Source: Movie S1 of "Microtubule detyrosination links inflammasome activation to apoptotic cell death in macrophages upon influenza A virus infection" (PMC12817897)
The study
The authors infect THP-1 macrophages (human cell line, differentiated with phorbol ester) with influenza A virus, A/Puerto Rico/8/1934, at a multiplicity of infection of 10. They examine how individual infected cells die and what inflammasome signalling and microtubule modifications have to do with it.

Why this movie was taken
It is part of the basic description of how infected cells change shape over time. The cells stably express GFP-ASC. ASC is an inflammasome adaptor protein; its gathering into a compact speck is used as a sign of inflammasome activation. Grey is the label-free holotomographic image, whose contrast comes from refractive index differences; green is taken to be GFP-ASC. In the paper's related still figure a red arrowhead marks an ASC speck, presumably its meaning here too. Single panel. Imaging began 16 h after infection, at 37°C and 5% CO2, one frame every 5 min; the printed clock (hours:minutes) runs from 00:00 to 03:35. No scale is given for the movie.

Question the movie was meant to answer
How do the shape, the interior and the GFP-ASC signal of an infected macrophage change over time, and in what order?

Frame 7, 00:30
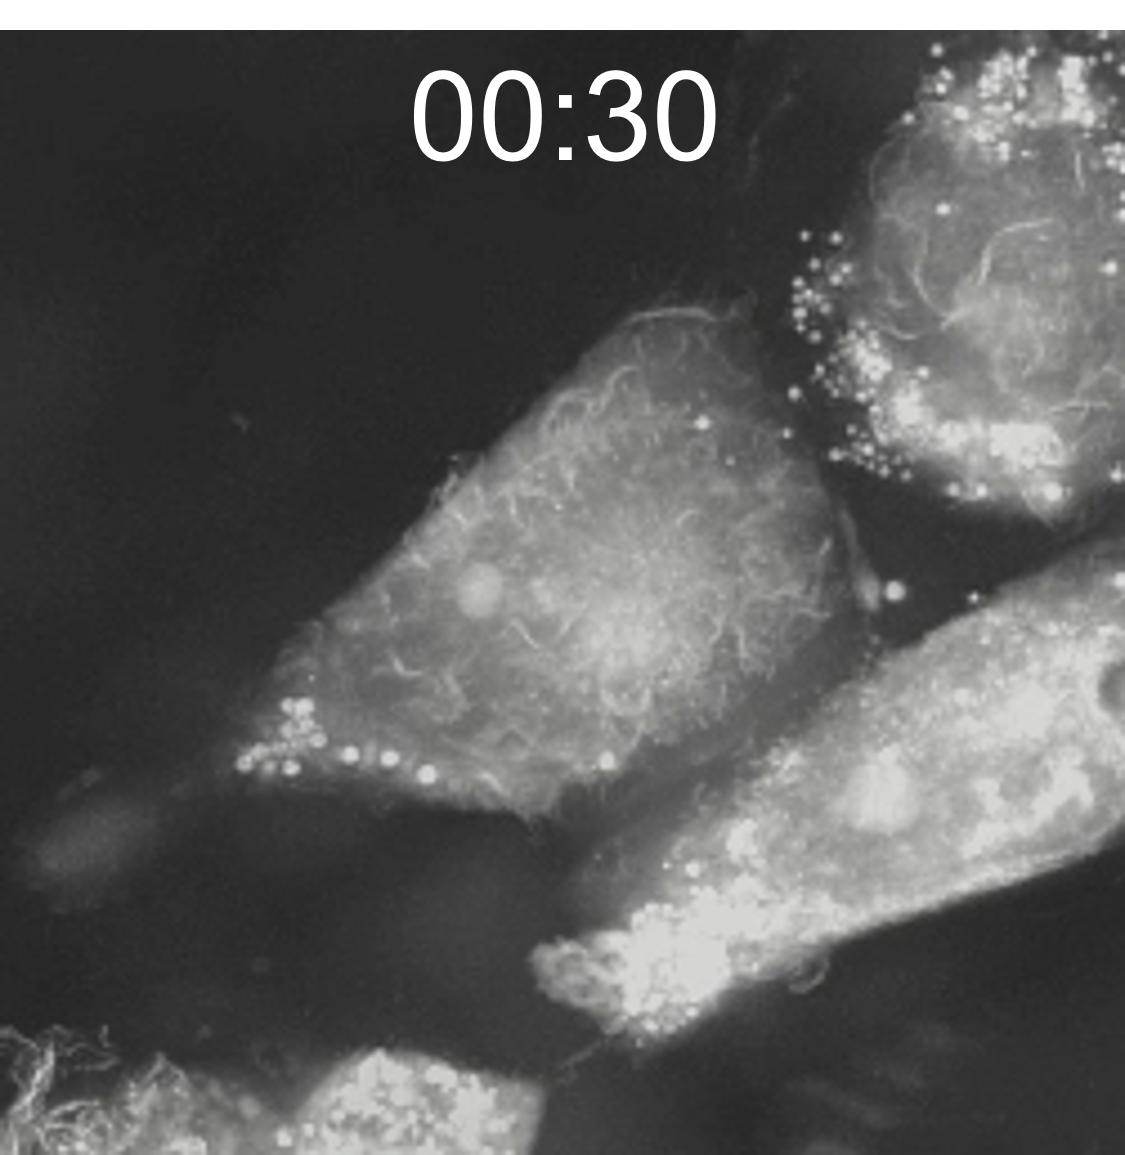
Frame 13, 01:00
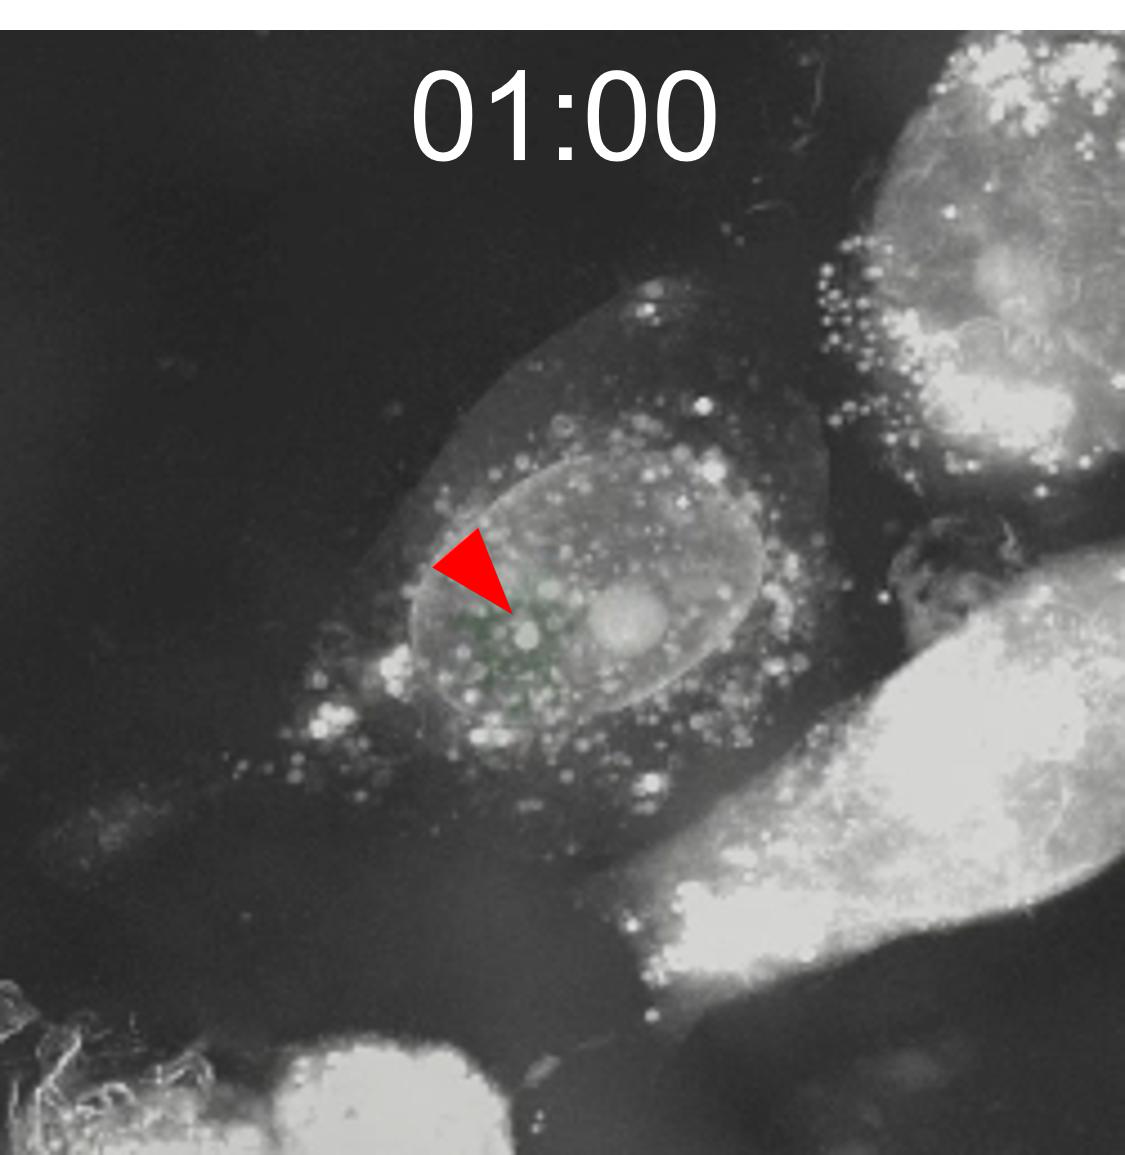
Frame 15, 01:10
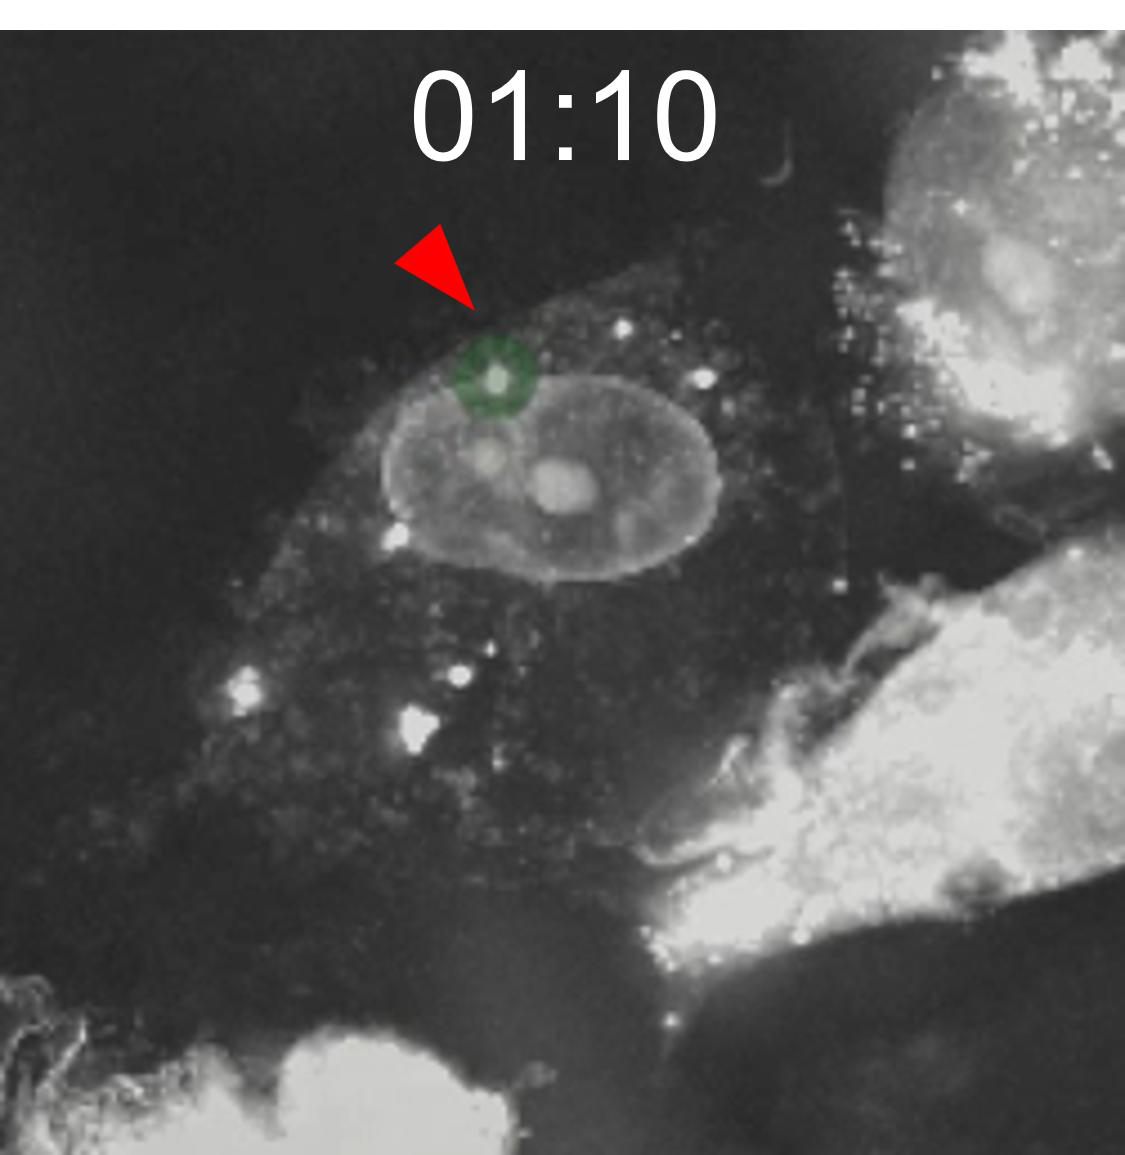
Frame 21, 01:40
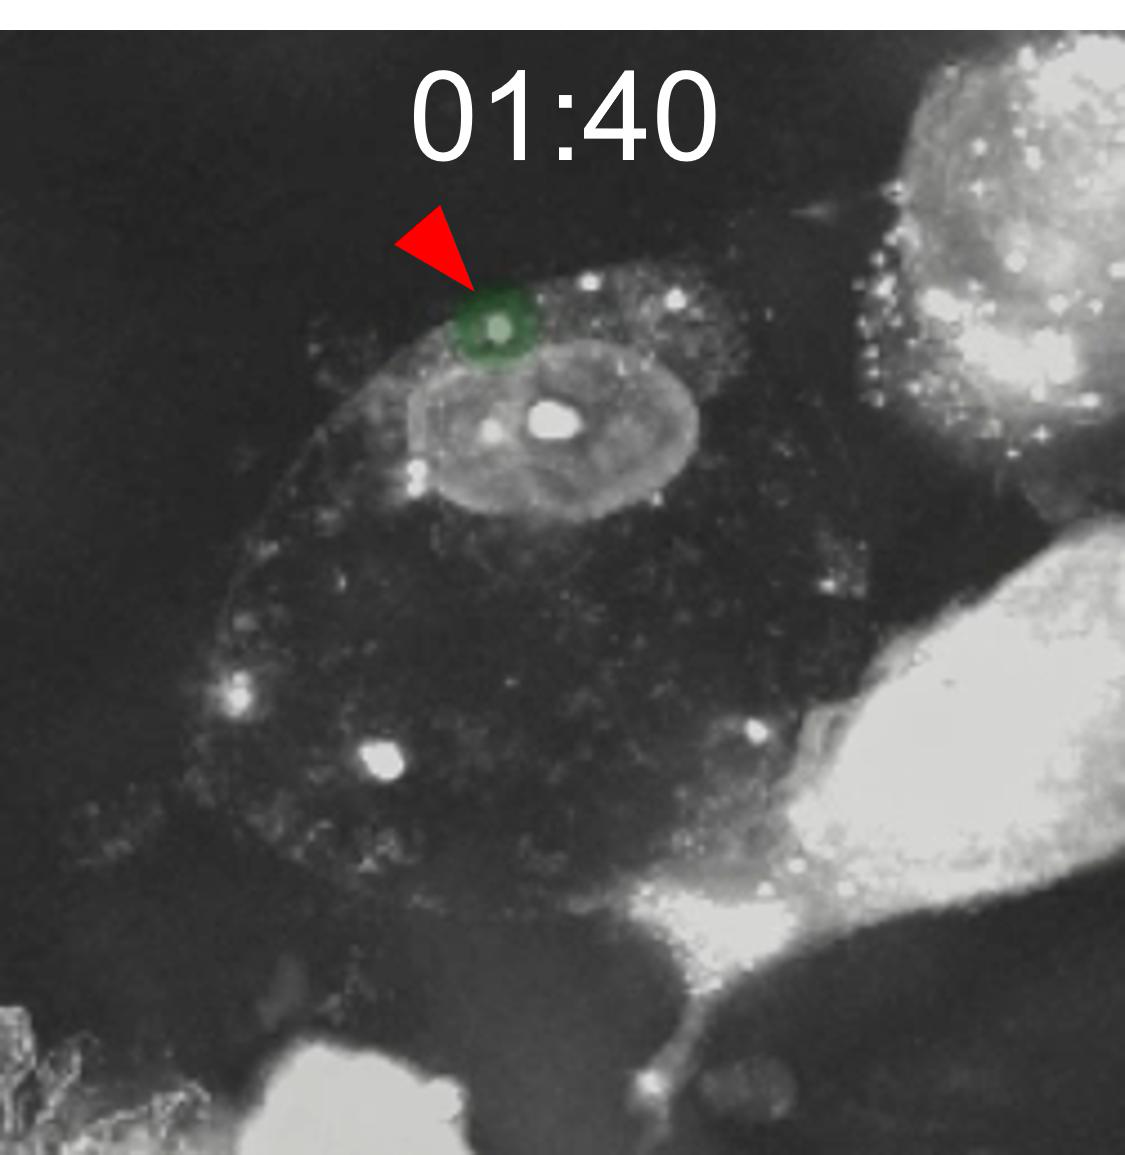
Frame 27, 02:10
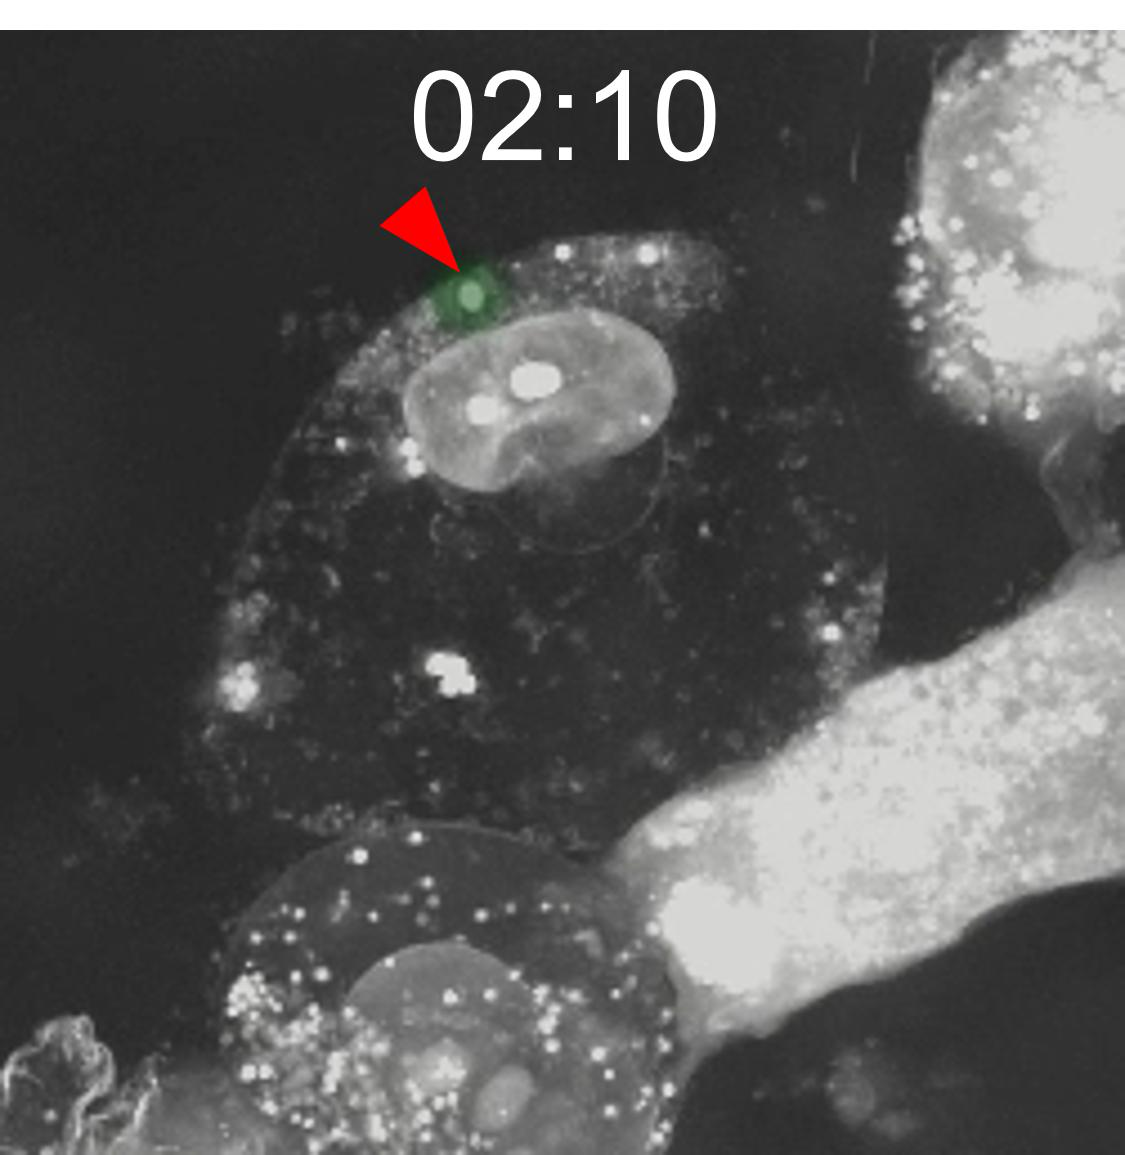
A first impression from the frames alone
Two different approaches to lysis: speck-first with little condensation, or long dense compaction with no visible speck. Frames show: the central cell thickens only slightly, gains a GFP-ASC focus and dilutes within about two frames. The second and third cells become compact and very dense for about an hour or more, then also balloon and dilute, with no focus in view. Inference: compaction may mark another death route (such as apoptosis-like shrinkage passing into secondary or gasdermin E lysis, or necroptosis), or a stalled state in cells with active volume regulation. The end states look alike, so endpoint lysis counts would merge them. Caveat: one cell against two partly cropped ones, and refractive signal in projection also rises when a cell rounds up.

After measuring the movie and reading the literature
Some cells condense long before they burst
In one film of flu-infected macrophages, the one cell with a visible inflammasome speck burst soon after the speck appeared, while two partly visible neighbours became very dense for 40 to 100 minutes and then burst with no speck seen; whether this marks a different kind of death cannot be told from these films.

What cannot be settled comes first. The claim of two routes needs whole-cell mass and volume, proof that each neighbour expresses the reporter, and caspase, MLKL or gasdermin tests in the same cells. None is available, and one comparison goes partly against it.

The pattern itself is real, in three lysing cells of one field. In the one speck-bearing cell, density rises modestly, a green focus appears at frame 11, the interior changes at frame 12, and grey falls from 133 to 57 over frames 13-16. The lower neighbour stays near the display ceiling for about 80 minutes, then balloons within one frame. The upper-right neighbour brightens over about 100 minutes, some 40 near the ceiling, and bursts over frames 34-36. Neither shows a focus. A fourth cell turns dense but does not burst, so only two of three dense cells lysed.

Movie S2 complicates the interpretation. The one cell marked there as speck-positive (focus in frames 1-14) is the same two-nucleus cell that later condenses strongly. Condensation therefore does not require absence of a speck. But that cell fades without ballooning, so it does not copy the neighbours' sequence; the authors call it apoptotic, which fits the idea that compaction can accompany another route. Its focus is also faint beside other green patches. I therefore call the interpretation untested rather than refuted.

The neighbours' missing speck is weak evidence. No cell in Movie S1 shows diffuse green before frame 11, and in Movie S2 expression looks very uneven. Both neighbours are cropped, and the authors filmed cells chosen for their speck. Secondary lysis after apoptosis fits the blebbed edges, but the lower cell's nucleus after bursting is large, round and smooth. Rounding probably explains much of the brightness, and clipping prevents a mass estimate.

The source paper already reports divergent fates among speck-positive cells, and shows that VX-765 leaves the ghost share unchanged. It does not discuss these neighbours in anything I could open; the images of Figs S1-S4 were not available. The nearest known result is that inflammasome-activated cells lacking gasdermin D bleb and then balloon (PMC7190276). What remains new is two cropped human cells condensing for 40-100 minutes before ballooning. The decisive experiment is whole-cell refractive-index mass and volume in cells with visible diffuse GFP-ASC, followed from before speck formation, with and without caspase-1, caspase-3/8 and MLKL inhibition.

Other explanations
1. Ordinary pyroptosis with an undetected speck (low reporter, off-frame, off-focus, or before recording). For: diffuse GFP not displayed, uneven expression in S2, cropping. Against: no focus in visible parts of 2 of 2 ghosts. About 40%; part of the best explanation.
2. Apoptosis passing into secondary lysis in at least one of the 2 neighbours. For: retraction, density, bumpy or blebbing edge before bursting; S2's apoptotic cell also condenses; caspase-1-driven apoptosis can end in ballooning (PMC7190276). Against: in the lower cell the nucleus after bursting is large, smooth and round with nucleoli, no beaded apoptopodia are seen, and the S2 apoptotic cell did not balloon. 15-20%.
3. Necroptosis or another caspase-1-independent lytic route. For: influenza engages it in myeloid cells (PMC10127685, abstract); VX-765 left the ghost share of dead cells unchanged. Against: no marker here; long compaction is not specific to it (established knowledge). About 15%.
4. Geometry and display as the main cause of the brightness: rounding raises a projected signal and the scale clips. For: edge retraction and ceiling. Against: changes are cell-specific, background stays at 37-41. About 40%; compatible with any of the above.

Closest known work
Nearest opened: PMC7190276 (passages). Inflammasome-activated Gsdmd-deficient mouse macrophages round, shrink or bleb, then balloon like pyroptotic cells. Same: a condensed or blebbing stage before a pyroptosis-like end. Differs: genetic loss of GSDMD, DNA transfection, mouse, rapid transition. What is left as new: only that 2 cropped influenza-infected human cells spent 40-100 min condensing before ballooning, next to 1 speck-bearing cell that did not.
PMC12817897 (source, opened): same cells; fates diverge among speck-positive cells; compaction then ballooning not discussed.
PMC6288192 (opened, passages): secondary necrosis without gasdermin E in Jurkat and THP-1 cells; no infection or speck. It weakens the gasdermin E guess.
PMC10127685 (opened, passages; abstract): influenza triggers necroptosis, caspase-8 apoptosis and caspase-1 pyroptosis; no speck-versus-density timing in the passages returned.
PMC5216131, PMC9343085, PMC7552060: search abstracts only.

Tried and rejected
Watershed outlines leaked between touching cells; only the central outline at frames 6 and 11 is used, and fixed patches replaced the rest. Fixed patches do not follow a moving cell. Global rescaling rejected: background stays at 37-41. Hidden neighbour specks: none above 3.0. The upper-right green cell of Movie S2 was considered as a reporter-positive, speck-free lysis control, but it is cropped and saturated in green when it breaks up at frames 19-20. The S2 cell was first taken as a full refutation; frames 96-121 show it fading without ballooning, so the verdict was softened to 'cannot tell'. Searches for refractive-index discrimination of these deaths and for compaction before macrophage pyroptosis gave no direct match.

